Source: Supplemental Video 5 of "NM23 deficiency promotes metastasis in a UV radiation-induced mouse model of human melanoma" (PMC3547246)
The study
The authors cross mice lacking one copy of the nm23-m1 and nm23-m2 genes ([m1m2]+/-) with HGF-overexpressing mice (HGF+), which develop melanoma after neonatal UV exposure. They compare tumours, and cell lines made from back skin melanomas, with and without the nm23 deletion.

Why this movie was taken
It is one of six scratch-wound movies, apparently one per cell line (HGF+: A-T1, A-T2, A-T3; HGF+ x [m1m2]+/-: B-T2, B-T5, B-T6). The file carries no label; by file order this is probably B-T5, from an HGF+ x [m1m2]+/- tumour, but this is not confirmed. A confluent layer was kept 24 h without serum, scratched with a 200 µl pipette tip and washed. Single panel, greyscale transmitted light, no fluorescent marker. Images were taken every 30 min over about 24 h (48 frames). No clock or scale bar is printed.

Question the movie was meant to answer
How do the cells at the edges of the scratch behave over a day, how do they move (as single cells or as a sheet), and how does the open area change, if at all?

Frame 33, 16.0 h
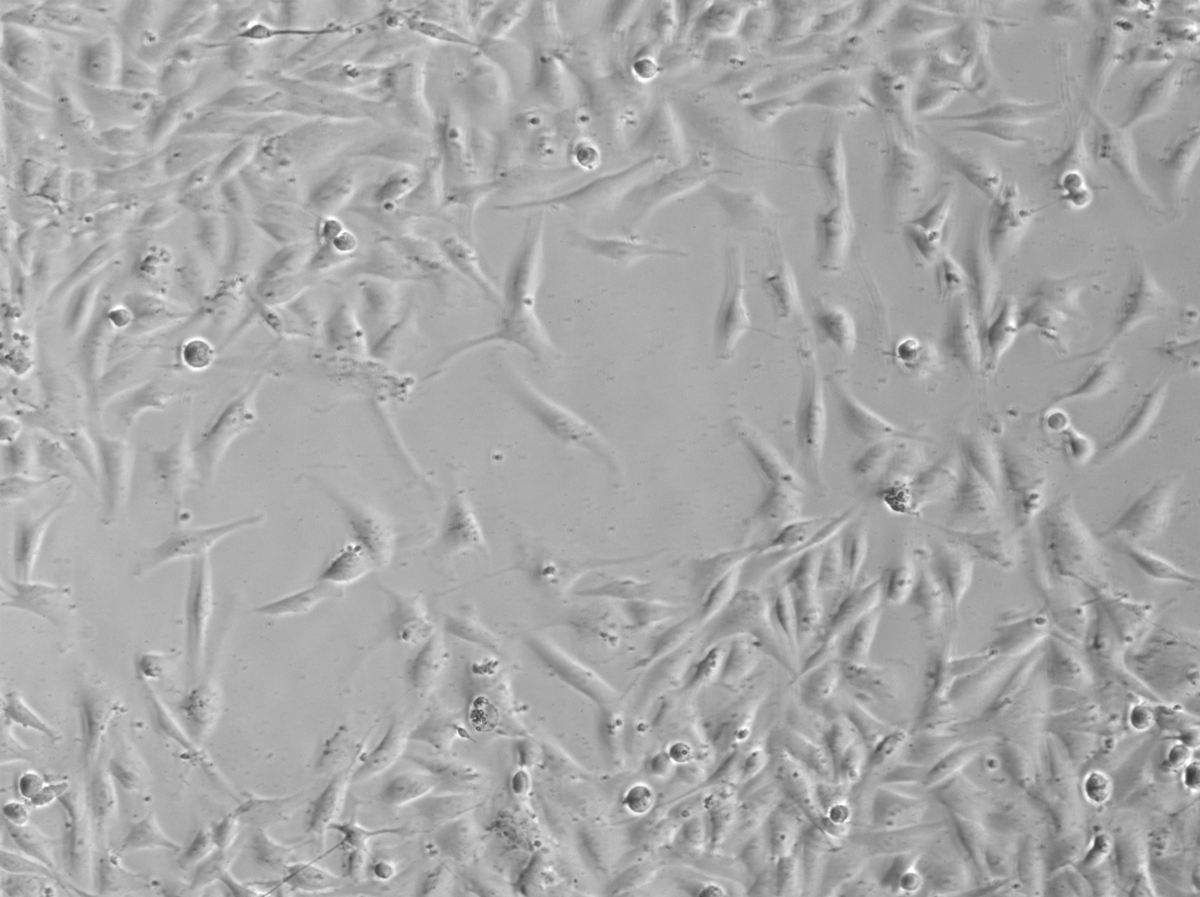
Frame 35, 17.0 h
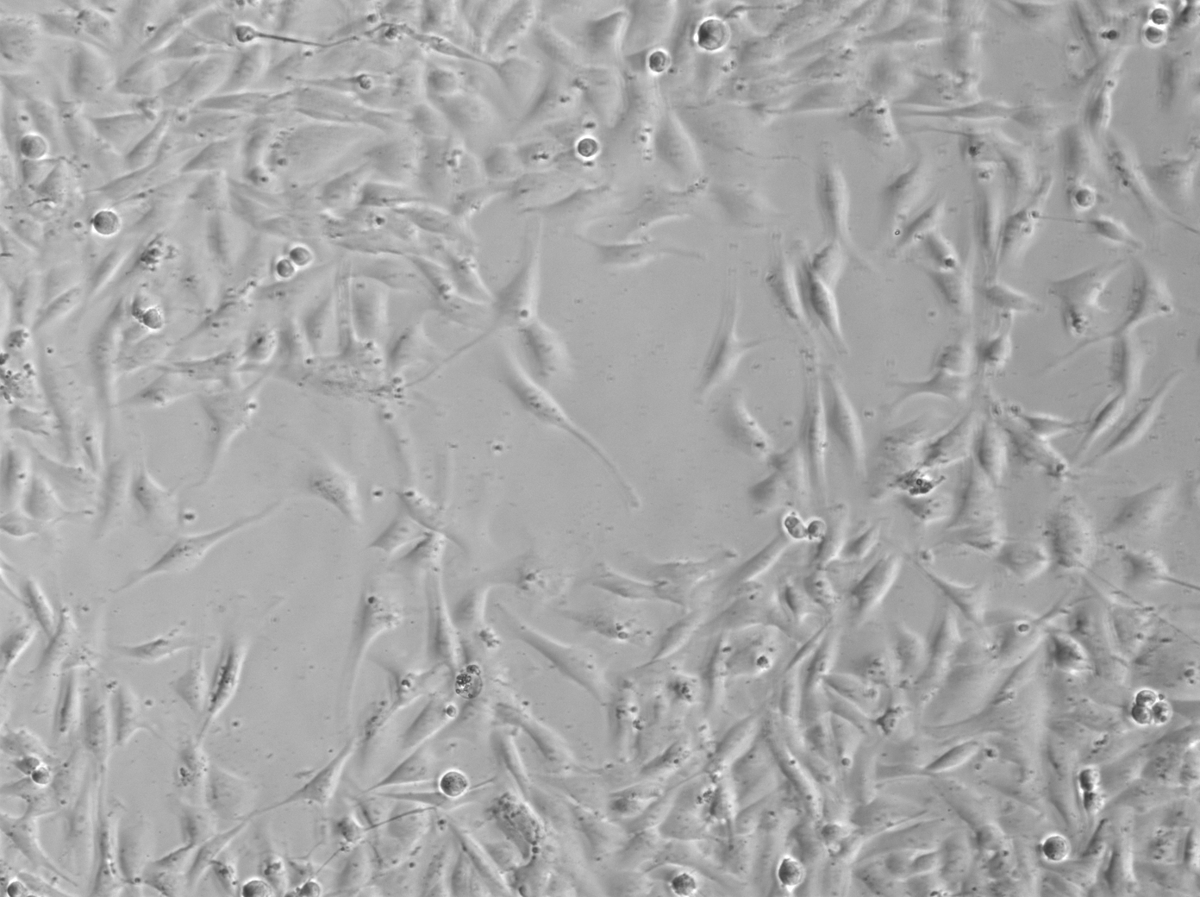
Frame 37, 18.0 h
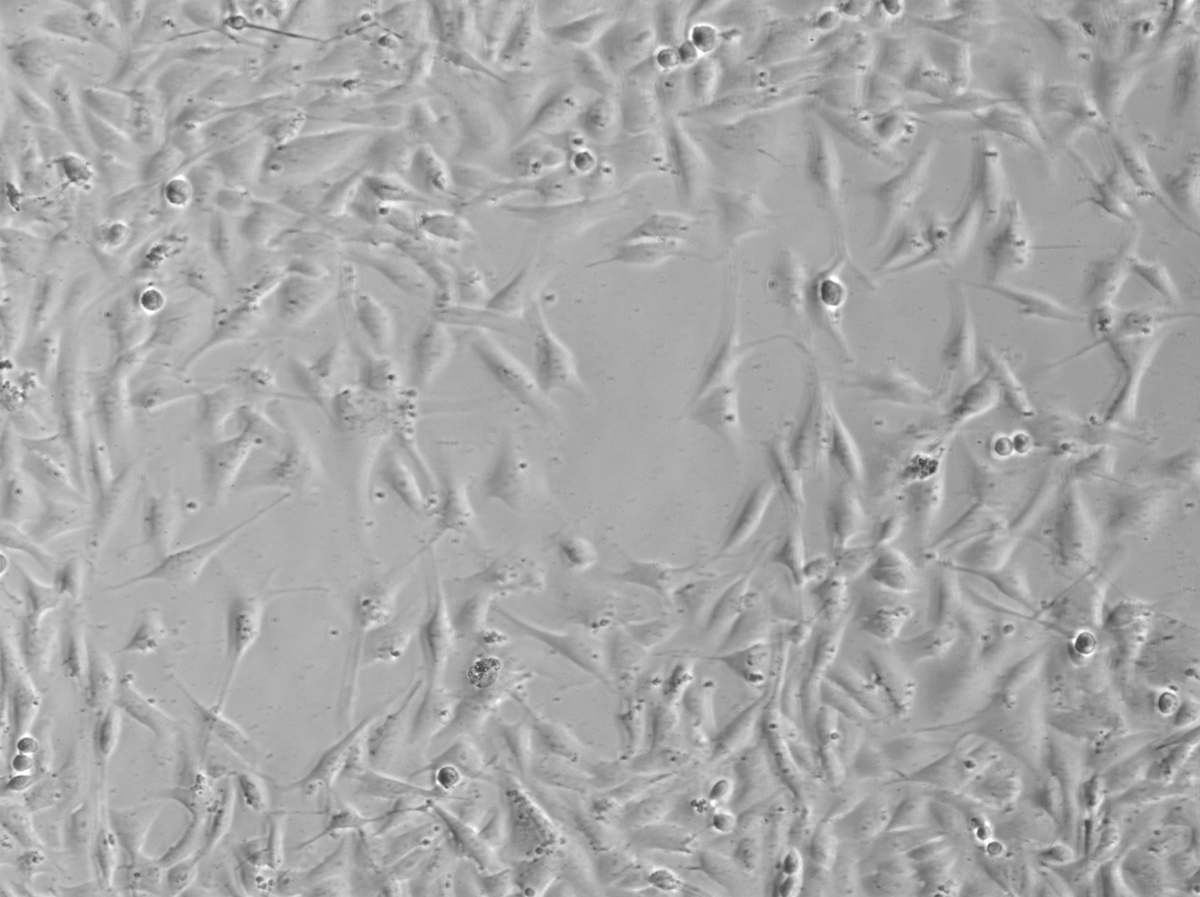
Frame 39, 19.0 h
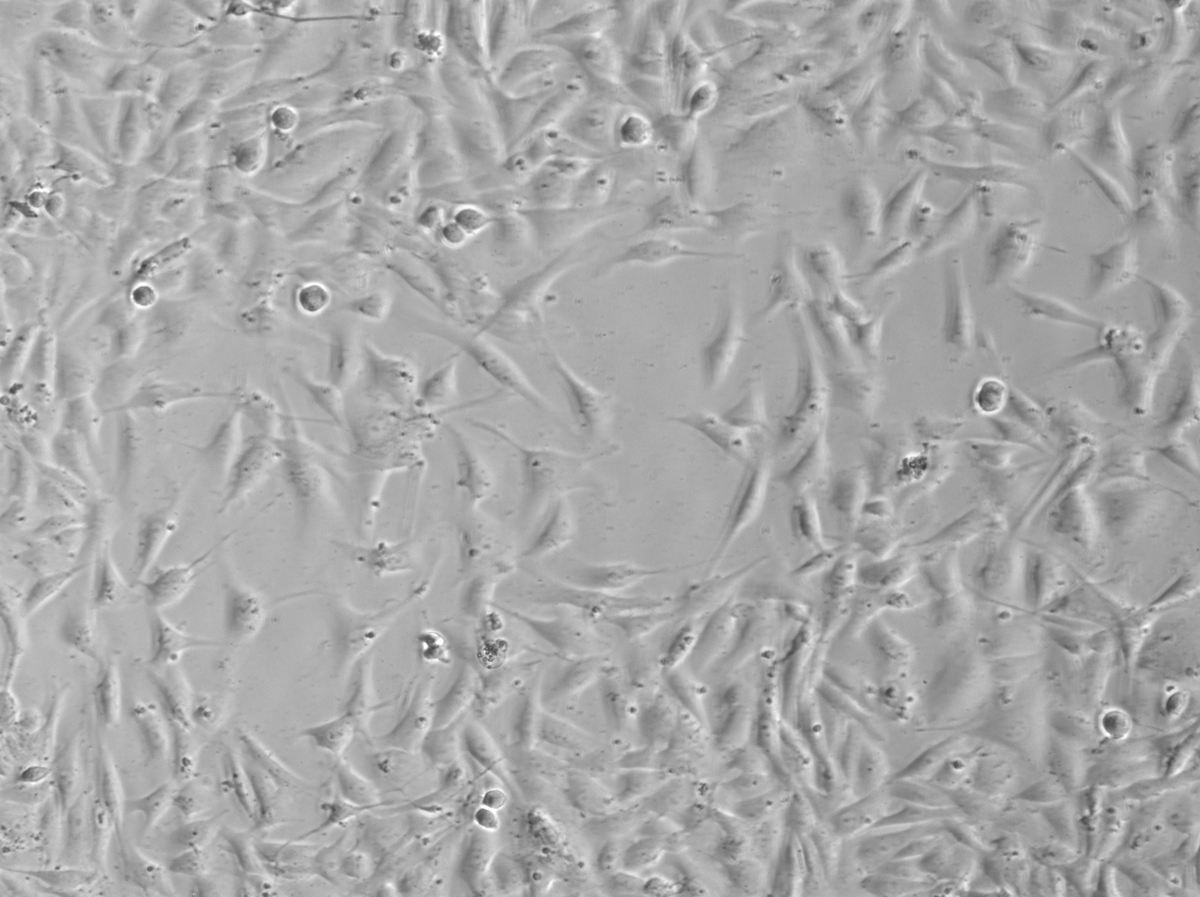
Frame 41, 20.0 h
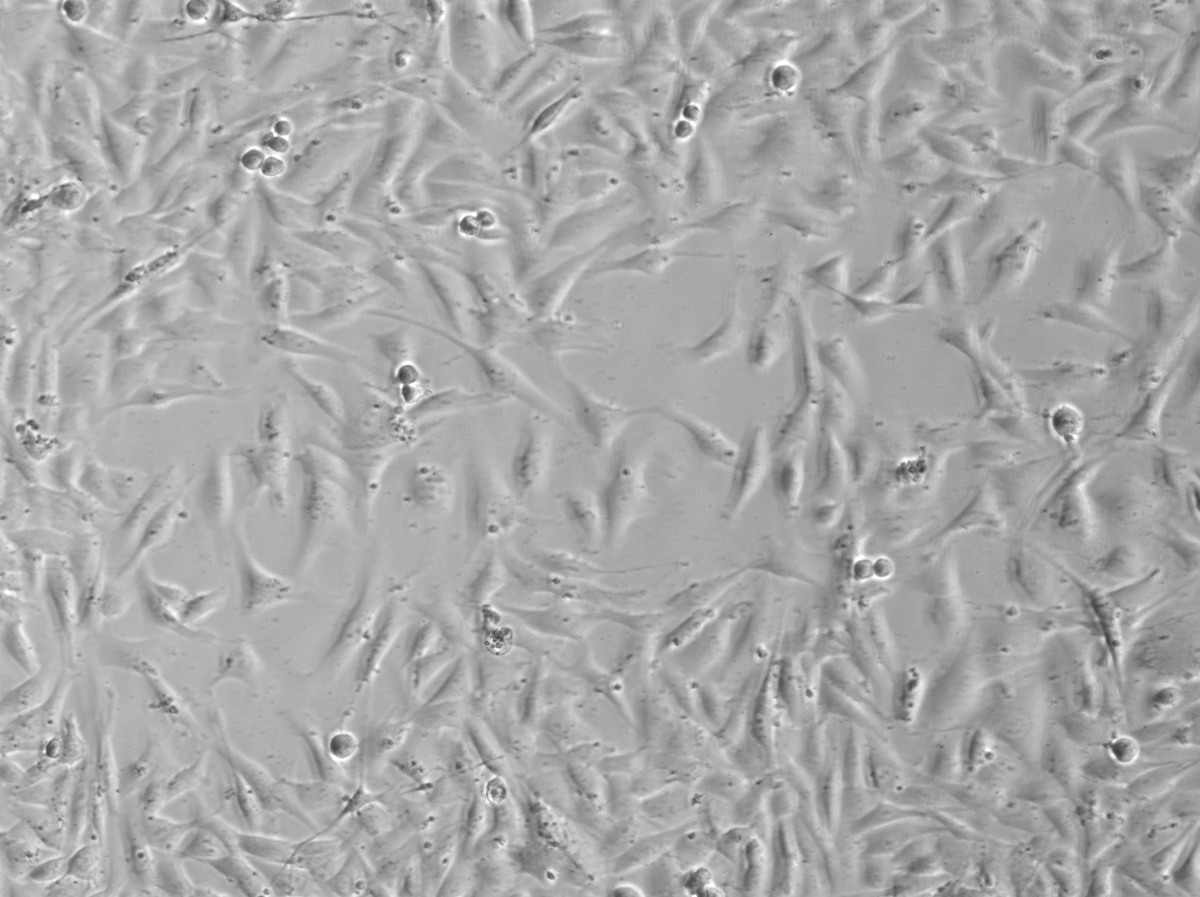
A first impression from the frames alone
Two three-body divisions in one patch, with bodies that are slow to respread. A sphere at 16 h becomes two bodies at 16.5 h and a three-body cluster at 17 h, which the notes did not single out. A compact round body remains near that site to about 19 h. A few cell lengths away, a sphere seen at 19 h and again at 20 h gives three bodies at 20.5-21 h. A round pair is still there at 22 and 22.5 h, and round bodies persist to 23.5 h. Most daughters here flatten in 0.5-1 h. Known biology links multipolar spindles to extra centrosomes, prolonged mitosis and unfit daughters. Two three-body outcomes close together, each with slow respreading, are hard to dismiss as one overlap, although neighbours rounding in turn could mimic this.

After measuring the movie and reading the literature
Apparent three-way divisions: neighbours dividing in turn
In both of two clusters that looked like one melanoma cell splitting into three, a neighbouring cell can be seen rounding up to join an ordinary pair, although three-way division of that neighbour cannot be excluded and a few cells do stay round for hours.

What cannot be tested comes first: without a nuclear label or frames closer than 30 min, spindle polarity is out of reach. Parentage can be checked, and there the claim fails.

The clusters exist. At site A one sphere at 16 h is followed by three bodies at 17 h; at site B three bodies stand together at 20.5 and 21 h.

At B, the sphere at 19 h is not the one at 20 h: it had made an ordinary pair by 19.5 h. The 20 h sphere is a different cell, and directly below it lies a flat dark neighbour. Half an hour later the flat cell is gone and a large sphere stands in its place, touching two small bodies. At A, a flat cell beside the 16 h sphere gives way to a large grey body at 16.5 h, next to a small pair still cleaving. So in 2 of 2 clusters the extra body came from a neighbour, which was the reader's own refuting condition.

Size agrees. In four clear divisions the daughters sum to 0.71-1.22 of the mother. The extra body alone is 1.58 times the supposed mother at B and 2.3 at A. The contours clip some spheres; by-eye diameters give about 1.3 and 1.9, so the margin at B is small.

Coincidence is enough. About seven detected cells round up per frame late in the movie, and nearby roundings are as common as chance predicts: 9 observed against 8.2 with times shuffled. At two other sites a pair beside a large sphere resolves into two pairs.

The slow respreading is partly right. One body at A stays round from 17 to about 20 h, and a pair at B for at least 1.5 h. At least two other sites also hold round bodies for hours, so nothing ties the delay to this patch. The late body at 23 h is newly rounded. The cause is untested.

Some measurements count against my reading. Four bodies are never seen together. The three bodies that remain sum to 0.88 (A) and 1.18 (B) of the neighbour, as a three-way division of that neighbour could also give, and the later pair at B sums to 0.67, just below controls. I infer two new daughters plus one older one, supported only by debris beads that stay put. A three-way division of the neighbour keeps about 8%. Such divisions are known, at 1-2% in MCF10A.

None of five sister movies showed a one-to-three event, but the detector also missed two visible triples, so this says little. The paper uses these movies for migration only; Fig. 5 shows no divisions. The finding is best set aside.

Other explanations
1. The first sphere divides in three (reader's version), about 3%. For: three bodies follow a sphere. Against: in 2 of 2 clusters a flat neighbour is seen to be replaced by the extra body, which is larger than the mother.
2. The neighbour divides in three after both first-pair daughters flattened within 30 min, about 8% for at least one cluster. For: three similar bodies at f35 and f43, whose summed size relative to the large sphere is 0.88 (A) and 1.18 (B), inside the two-way control range, so conservation of size is met; the later pair at B sums to 0.67, 0.73, 0.74 at f44-46, the first just below controls (0.71), as a missing third daughter would give. Against: debris beads stay by the upper-left body f42-f43, suggesting a leftover first-pair daughter (inference); needs two daughters to flatten in one interval.
3. Floating or dead round cells joining the cluster, about 3%. Against: flat precursor seen.
4. Splice, drift or focus artefact, below 1%.

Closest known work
Nearest: PMC13325660 (opened, passages): spontaneous tripolar mitosis in MCF10A at about 1-2%, 99.4% survival, nuclei stained; same apparent outcome, but here no label and parentage fails. PMC2289843 (opened, passages): multipolar mitoses shown with H2B-GFP every 60 s. PMC7614879 (opened, passages): oncogenic Ras speeds respreading after mitosis; here some cells are slow, genotype link untested. PMC10471751 (opening of abstract only): limits automatic mitosis linking to two daughters, the same assignment problem. Nothing is left as new.

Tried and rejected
Two early detectors gave too many false hits and a third timed out. The final one finds most bodies at A and B but did not group the triples at f35 and f43, so parentage rests on viewing frames, not on it. Its threshold scales with background and flags debris early, so only late frames were used. Its track lengths join successive cells (for example f38-f47 near 490,790) and were not used as respreading times. Mitotic hot spot tested and rejected. Genotype comparison not attempted: labels unconfirmed, debris differs.

